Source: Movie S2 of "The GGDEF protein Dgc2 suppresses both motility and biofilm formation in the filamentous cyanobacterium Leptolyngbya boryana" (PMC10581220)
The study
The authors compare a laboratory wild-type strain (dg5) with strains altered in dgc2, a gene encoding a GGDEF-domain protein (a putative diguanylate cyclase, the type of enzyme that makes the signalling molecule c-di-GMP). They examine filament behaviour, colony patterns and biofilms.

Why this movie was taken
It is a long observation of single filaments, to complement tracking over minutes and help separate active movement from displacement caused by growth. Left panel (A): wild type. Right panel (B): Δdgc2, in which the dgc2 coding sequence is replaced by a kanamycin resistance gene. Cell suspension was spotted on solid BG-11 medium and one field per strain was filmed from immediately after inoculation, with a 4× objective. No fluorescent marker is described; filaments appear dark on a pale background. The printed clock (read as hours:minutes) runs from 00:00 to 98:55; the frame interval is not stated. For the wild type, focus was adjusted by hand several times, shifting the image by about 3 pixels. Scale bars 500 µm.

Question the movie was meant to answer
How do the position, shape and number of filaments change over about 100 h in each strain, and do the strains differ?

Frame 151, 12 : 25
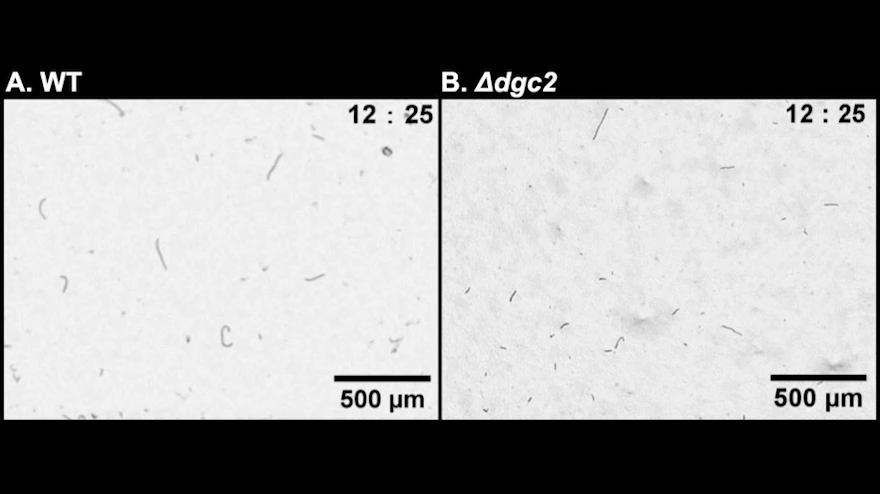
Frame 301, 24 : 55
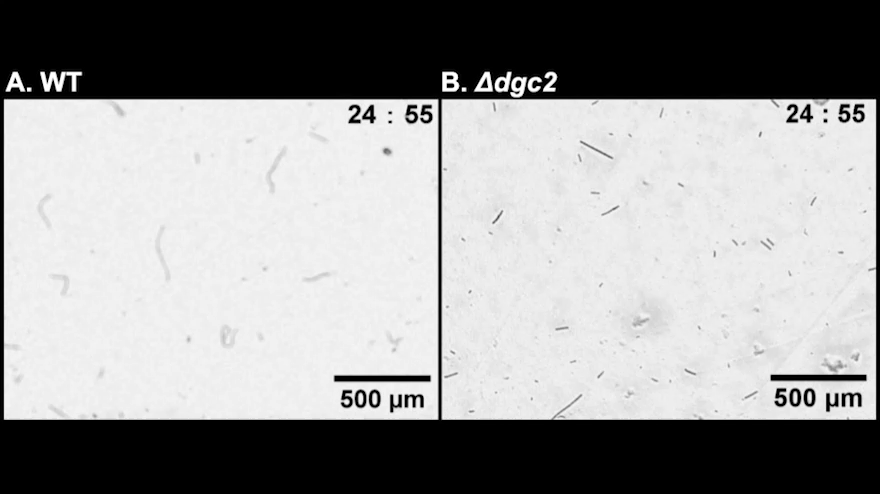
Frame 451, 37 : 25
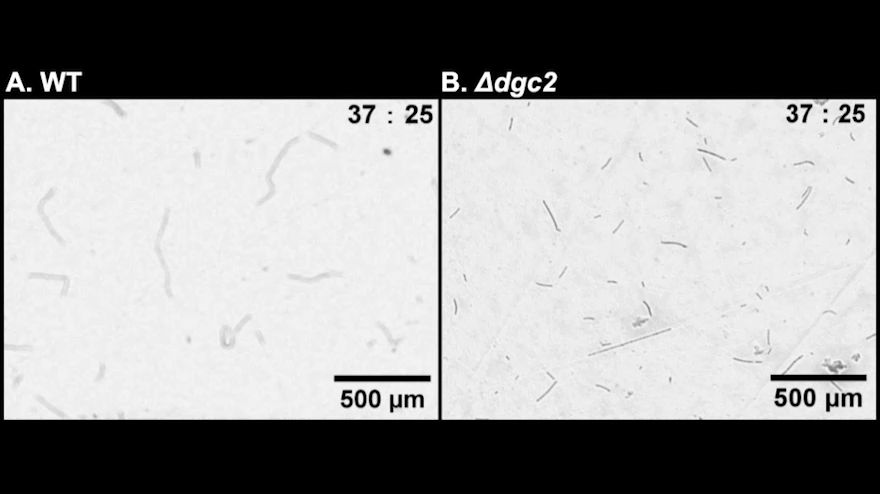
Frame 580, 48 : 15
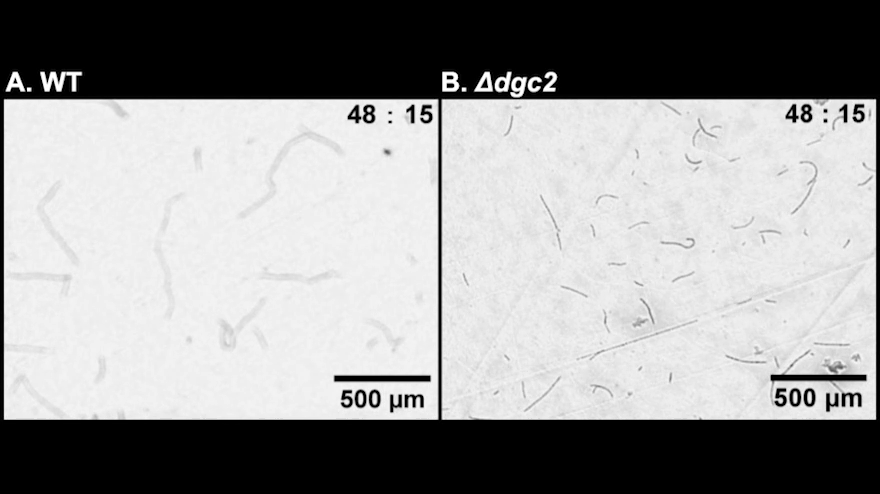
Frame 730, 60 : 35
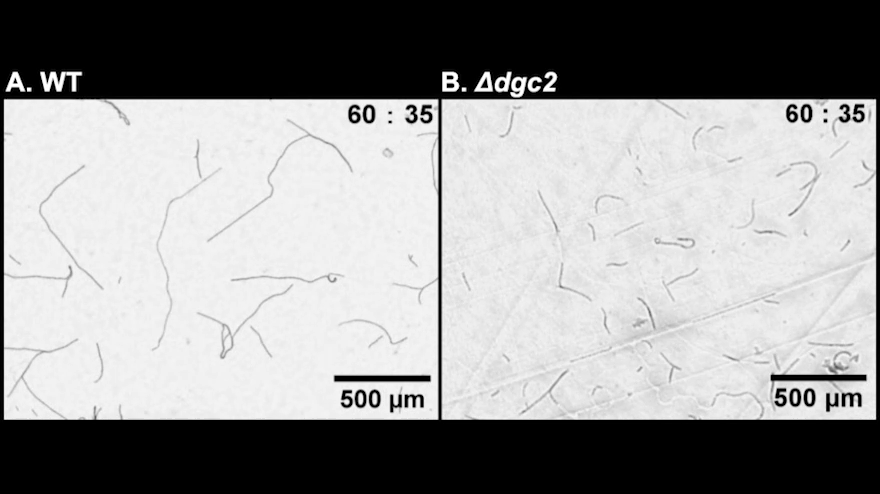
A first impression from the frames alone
Motility comes in two waves separated by a long, reversible rest during which growth continues. Movement spreads after about 12 h and peaks near 27 h. It then almost stops (about 96–97% of filament length in place per ten minutes, 44–60 h) and returns from about 61 h. Well-separated filaments settle over the same hours while a followed filament keeps doubling in about 16 h, so starvation or death is unlikely. A shared cue (surface water, light, nutrients, density, a secreted signal) or a physiological switch is inferred. If Dgc2 simply restrained gliding, its loss should give steady motility, so a second control layer seems to exist. The spacing does not obviously fit a 24 h cycle.

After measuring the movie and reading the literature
Gliding mutant filaments move, pause a day, resume
In one filmed field, filaments of a cyanobacterium lacking the gene dgc2 glide vigorously about a day after plating, mostly sit still but keep growing from about 44 to 62 hours, and then leave their places one after another over many hours; the paper already describes the pause and return.

Filaments of Leptolyngbya lacking dgc2 do not glide steadily after plating. Measured as the share of filament length displaced by more than about 16 µm in ten minutes, movement is slight for twelve hours, rises to about half of all length near 27 h, drops below 5% by 44 h, reaches about 2% near 59 h and passes 5% again at 64 h. Counting filaments gives the same course: 56% moving, then 3-5%, then 15-20%. Wild type, processed the same way, stays near zero. Overlays show the change directly. Drift, duplicate frames and focus do not explain it. The observation is confirmed, in one field. The return is weaker and more uneven than the first wave.

The pause is not death or starvation. Total length doubled in about 21 h during it; two cleanly followed filaments lengthened 2.0-fold and 1.6-fold, although a third grew little. Resting filaments later moved.

The word 'wave' needs care. Filaments settled mostly between 28 and 54 h. Of 36 filaments resting at 55 h away from the groove, 35 were in place at 64 h, 29 at 70 h and 13 at 80 h. Departure is thus spread over many hours, and this corrects my earlier impression that most stayed. I tested whether movers trigger departure. A mover was nearby in the last half hour in 8 of 28 cases, against 9% for staying filaments, but earlier windows show no excess and a filament's own first sliding can give the late signal. Contact is therefore not established.

The cause is untested. There is one plate, no light or humidity record in what I read, and no replicate. The authors' idea that synchronised division gates motility fits poorly with onsets some 50 h apart, doubling near 20 h and staggered restarts, but division was not observed. Slow drying, light and density remain open; wild type cannot report them because it does not glide. A second control layer beyond Dgc2 is compatible with the data, not shown. That the mutant's colony stays compact in long darkness and spreads after light already points to other control (Fig. S4).

Only the active phase could be checked elsewhere: in Movie S1, 47% of mutant length moved in ten minutes, against none in wild type or the complemented strain. Movie S3 is too late and too dense.

The finding is published. The Results describe low activity at 40-60 h and renewed activity near 65 h, and call the pause unexplained; reviewers raised it. Fig. S3 shows stills only. What is added is a time course, growth during the pause and staggered departure. Interest is low.

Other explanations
1. Cell-cycle gating with synchronised divisions (authors' suggestion). For: the pause lasts about one doubling. Against: onsets at about 12 h and 62 h are some 50 h apart, over two doublings, and departures spread over about 14 h (10-90%). Division was not seen. About 0.1.
2. Surface water, drying or handling. For: one plate, no logged humidity, several refocus jumps; WT cannot report water because it does not move. Against: fall and rise are gradual with no matching brightness or drift step. Slow water change stays open. About 0.2.
3. Light. The paper finds ivy-like, non-spreading mutant colonies after 28 d dark and spreading after light (Fig. S4). No light log found for this movie. About 0.07.
4. Density, tracks, slime or contact recruiting resting filaments. For: the 8 of 28 v 9% and 12 of 22 v 18% late-window excess; rising density. Against: no excess in earlier windows under the strict definition. About 0.2 as main driver of the return.
5. Population turnover: movers leave the field and sticky ones accumulate. For: one field, fast movers. Against: moving length itself falls fivefold (158 to 30 px), and resting filaments later leave. Contributor only.
6. An unidentified internal switch, including the second control layer proposed. Compatible, not shown. About 0.4, mainly by default.
7. Death or starvation: rejected by growth and by later departure of 22 of 36.
8. Focus or segmentation artefact: rejected for 24-66 h by sharp frames and overlays.

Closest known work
Nearest, opened: PMC10581220 (the source), same observation, same movie, nearly the same times. Left as new: the numerical time course, growth during the pause, and the spread of departures (22 of 36 over about 59-80 h).
PMC12286601 (opened, passages): Fluctiforma filaments show stop-go movement with long-tailed dwell times, mostly seconds; not day-long or population-wide.
PMC6495340 (search abstract only): Nostoc hormogonia, a known motile state in a differentiating genus; not this alternation.
PMC8365994 (search abstract only): Pseudanabaena migrating clusters; no pause in the abstract.

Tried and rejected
Raw frame differencing: misled by clock digits, periodic pulses and refocusing. Duplicate frames: none. Drift: excluded. Groove as false stationary length: masked, time course unchanged. My first departure list (47 objects) included 11 groove objects and at least one hooked filament already disturbed near 60.6 h; replaced by 36 objects. 'More than half stay put': rejected, 13 of 36 left at 80 h. Contact as trigger: tested in five windows and two definitions, inconclusive. Departures after 88 h coincide with refocusing and were dropped. Automated single-filament lengths jump at merges; only unmerged stretches used.

